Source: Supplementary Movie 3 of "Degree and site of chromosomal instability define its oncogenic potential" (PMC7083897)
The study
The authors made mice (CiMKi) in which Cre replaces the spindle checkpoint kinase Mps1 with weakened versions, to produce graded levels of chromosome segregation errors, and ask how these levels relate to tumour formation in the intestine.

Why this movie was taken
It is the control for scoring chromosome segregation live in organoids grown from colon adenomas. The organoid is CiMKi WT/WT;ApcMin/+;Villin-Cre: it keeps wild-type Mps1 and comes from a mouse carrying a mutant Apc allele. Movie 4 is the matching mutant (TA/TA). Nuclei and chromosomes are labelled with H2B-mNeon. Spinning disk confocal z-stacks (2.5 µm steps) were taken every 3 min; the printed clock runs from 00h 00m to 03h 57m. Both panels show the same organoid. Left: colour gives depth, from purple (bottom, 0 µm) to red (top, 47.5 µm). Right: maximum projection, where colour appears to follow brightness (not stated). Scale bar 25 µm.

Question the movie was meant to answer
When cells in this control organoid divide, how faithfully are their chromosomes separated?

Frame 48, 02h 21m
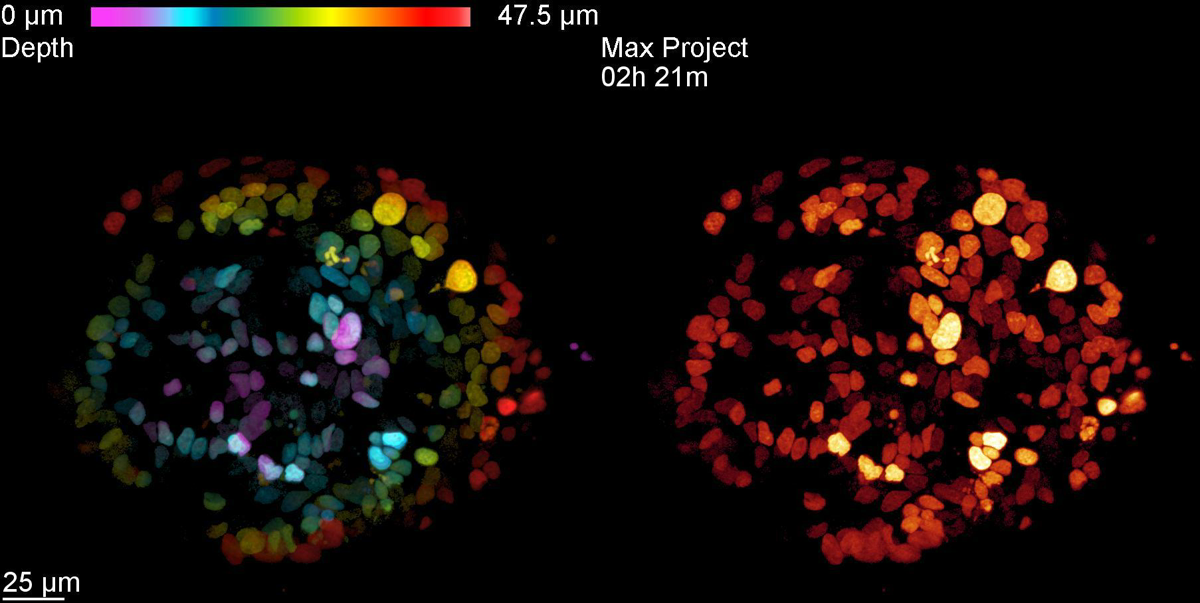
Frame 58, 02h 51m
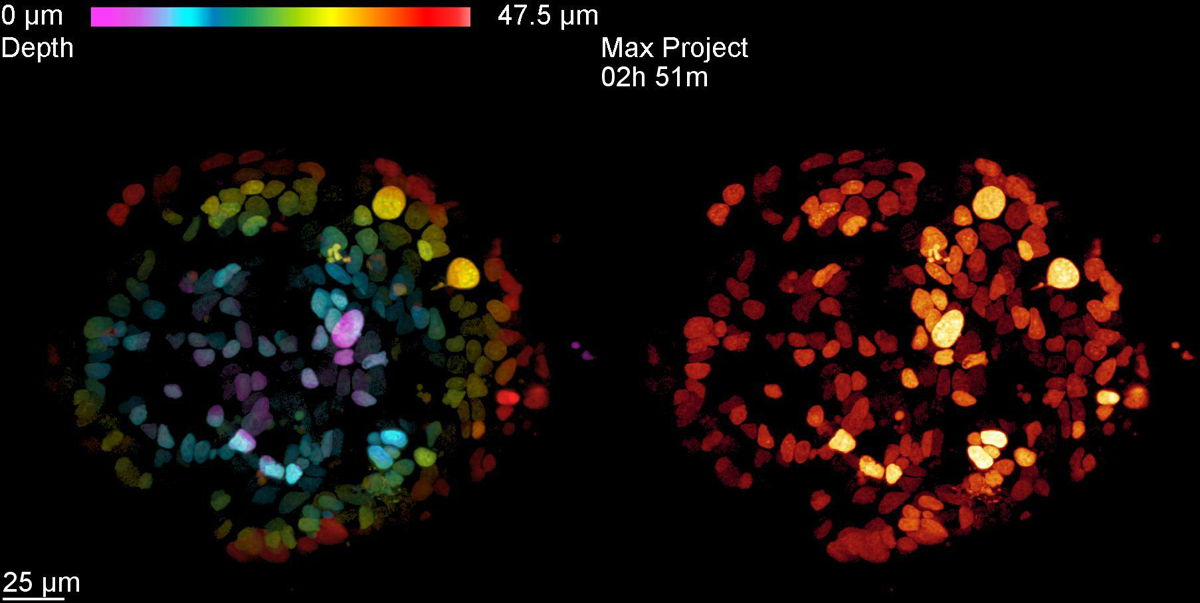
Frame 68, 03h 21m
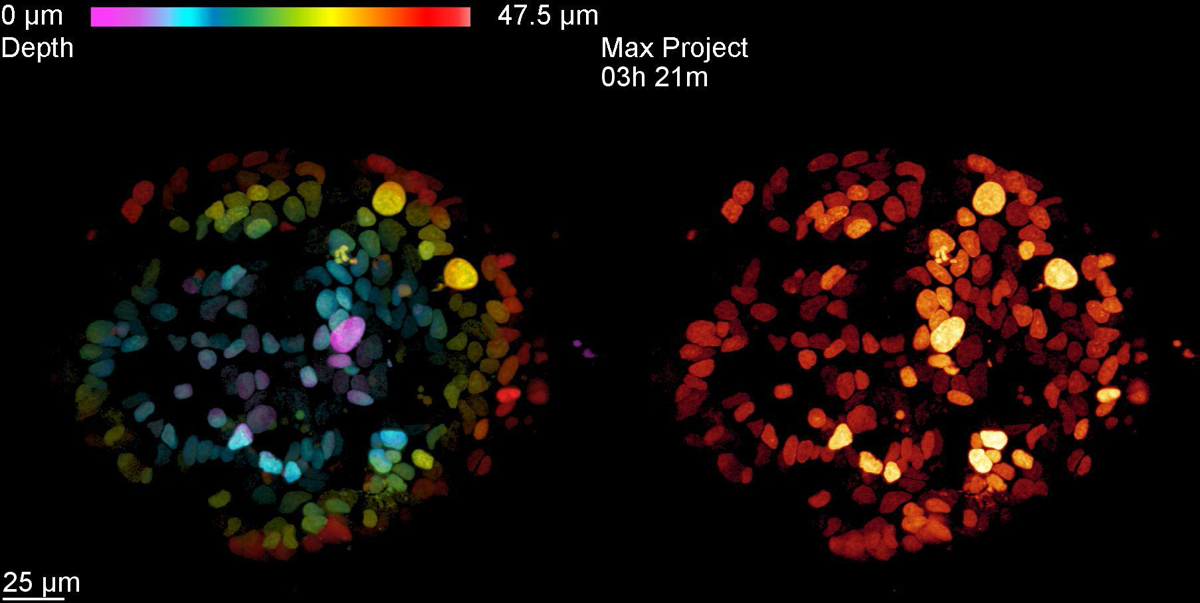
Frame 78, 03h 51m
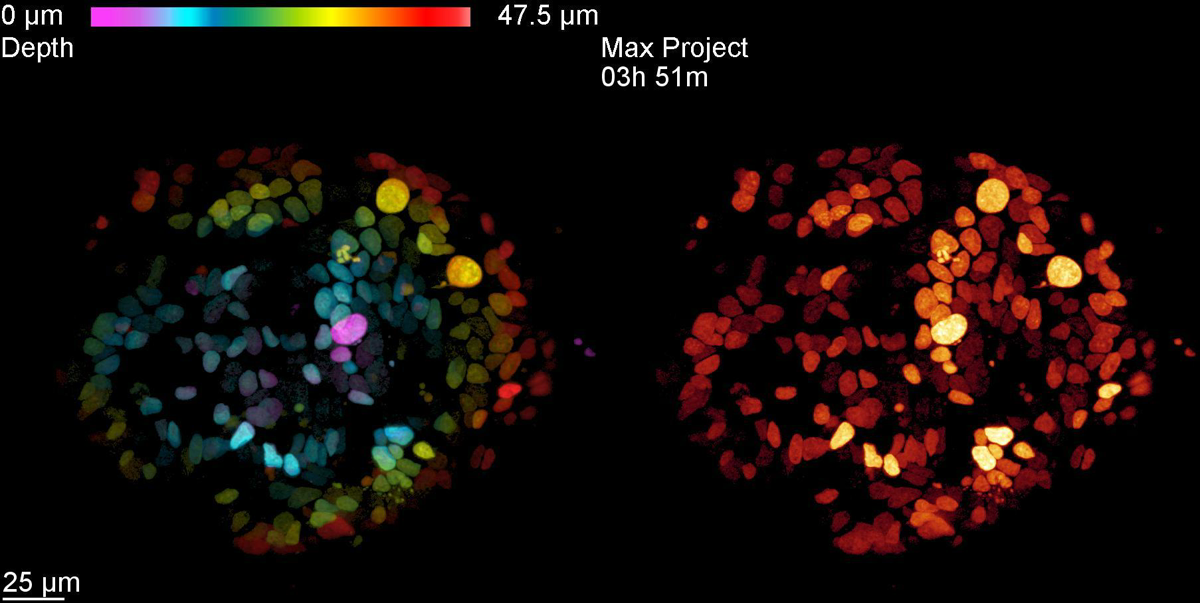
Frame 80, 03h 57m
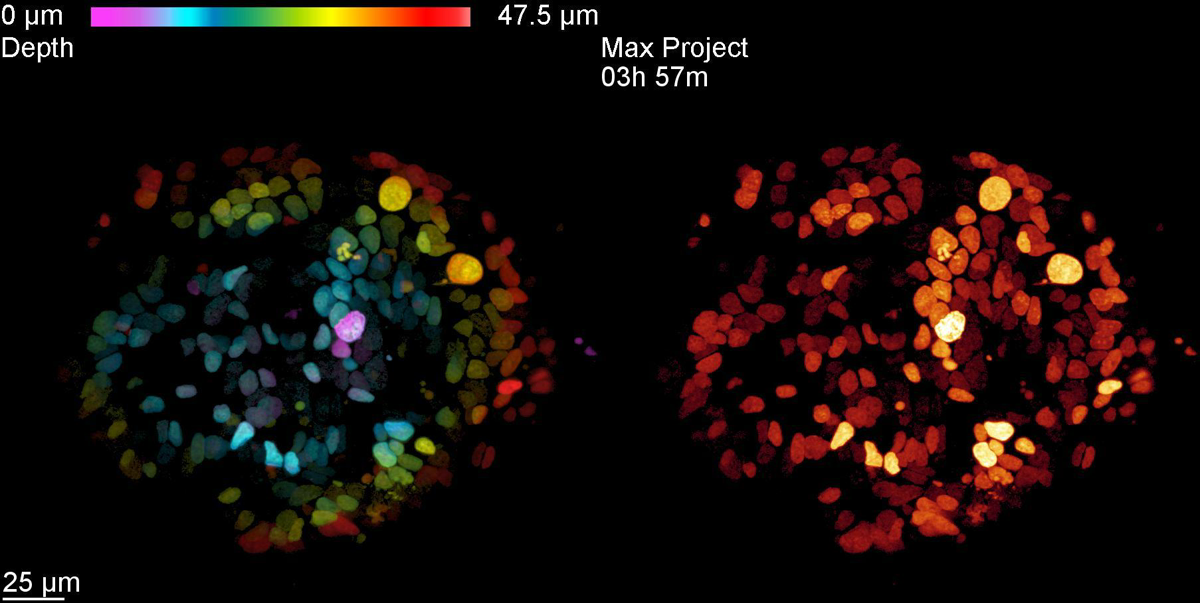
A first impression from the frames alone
An unusually large nucleus appears to enter prophase, so a possibly polyploid cell still cycles. Seen: chromatin is fairly even until about 3 h 51 min, then mottled, then coarse with dark gaps by 3 h 57 min as the outline shrinks and rounds. Other persistent giant nuclei stay smooth. Known: tetraploid cells often carry extra centrosomes and can divide in a multipolar way. Inference: if this nucleus is polyploid, the wild-type-Mps1 control contains a source of segregation errors independent of Mps1, and the movie ends just before it would show. Size alone does not prove ploidy.

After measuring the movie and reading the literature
A giant nucleus seems to start dividing
In a control mouse colon tumour organoid, one of three giant nuclei shrinks and its chromatin coarsens in the last frames, most likely the start of division, but whether it carries extra chromosome sets and how it would divide cannot be seen.

DNA content, centrosomes and the outcome of division cannot be tested in this clip, so the first reader's main idea, a polyploid source of errors independent of Mps1, remains open. What can be tested is whether a giant nucleus changes, and it does.

The control organoid contains three nuclei far larger than the rest. One of the three, near the floor, falls from 150 to 111 µm² between 03h48 and 03h57, brightens, and its chromatin breaks into clumps with dark gaps. Two other giants and a neighbour stay steady, which argues against a focus jump or display change. Clear mottling occupies only the last two frames, slightly later than reported.

Two ordinary cells in the same movie were followed from condensed chromatin to a two-way split, and others were seen condensing. Prophase is therefore the best reading, at about 80%. Some results are less friendly: the giant shrinks more than control cells did before breakdown, and its texture hardly rises once divided by brightness, perhaps because the display is near white. Early death is possible at about 14%.

Size supports a doubled genome only weakly. Four clean dividing cells peak at 85 to 98 µm², giving a ratio near 1.6, close to the 1.59 expected for doubled volume. But the giant measured 122 µm² midway through the movie, comparison at prophase gives only 1.3 to 1.4, and two overlapped dividing cells measured above 110 µm². Height is unknown. About even odds is fair.

In the mutant movie, one giant nucleus, 3.7 times the median area, condenses and splits into two after some chromosomes stay off the plate. This shows that a giant can divide in a related organoid. Weakened Mps1 may explain its stray chromosomes, so it says nothing about the control. No second control organoid was available.

The paper passages and Figures 3 and 4 do not mention giant cells; the control adenoma cells are plotted almost entirely at two copies. Recordings lasted 8 to 12 hours, so later raw frames may hold the answer.

The nearest paper opened followed genome-duplicated cells dividing in human colorectal tumour organoids, with 3 of 12 forming three or more poles and most dividing in two. What is left here is one mouse adenoma cell at the start of probable division, with ploidy and outcome unknown. The raw stack after 03h57 would settle whether and how it divides; DNA staining would settle ploidy.

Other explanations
1. Early death (pyknosis), about 14%. For: fast shrinkage and brightening, more shrinkage than control prophases, small specks beside the nucleus at f78. Against: clumps and gaps within a largely continuous outline; a small bud is already there at f2-5, so specks do not decide.
2. z-sampling or rotation, about 6%. For: depth colour shifts from magenta to lilac at f79-80, so height or depth changes; earlier rotation changed projected area. Against: neighbour and other giants steady, area and texture change together.
3. Prophase of an ordinary 4N G2 cell that is flat or large: about 50% given prophase. It was not excluded; see the lower size ratios above.
4. Overlapping nuclei: outline is a single ellipse, solidity 0.96-0.97 in the clean frames. Fusion or earlier binucleation would be an origin of polyploidy rather than an alternative.

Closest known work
PMC8346364 (opened), nearest: patient colorectal tumour organoids. Genome-duplicated cells after mitotic slippage re-entered mitosis; 3 of 12 had three or more poles, most later divisions were fairly normal and bipolar; 8N daughters were sequenced. Same: duplicated cells cycling in colorectal tumour organoids, already stronger than this movie. Differs: human cancer, known origin and ploidy. Left as new: at most one mouse Apc adenoma cell with wild-type Mps1, ploidy and outcome unknown.
PMC3248137 (opened): mouse 3T3 tetraploids that divide bipolarly stay stable, so tetraploidy need not give errors.
PMC9957731 (abstract only): polyploid giant cells in ovarian carcinoma organoids.
PMC4808040 (abstract only): tetraploid cells more sensitive to MPS1 inhibition.
Searches in checks gave no direct match in mouse Apc organoids; open papers only.

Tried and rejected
Integrated H2B brightness as DNA measure: rejected (lentiviral expression, depth loss, maximum projection, saturation). Brightness-normalised texture: did not clearly separate the giant at f79-80 from its earlier frames, a negative result reported above. Cells C (116-121 µm²), E (95-112 µm²) and F (about 90 µm²) as size references: overlapping neighbours or jumping segmentation; left out, though C and E would lower the size ratio. Movie 4 giant area after f73: merged with a neighbour; f72-73 used. Tracks nb2 and early F jumped to other nuclei; discarded. One script failed and was redone.

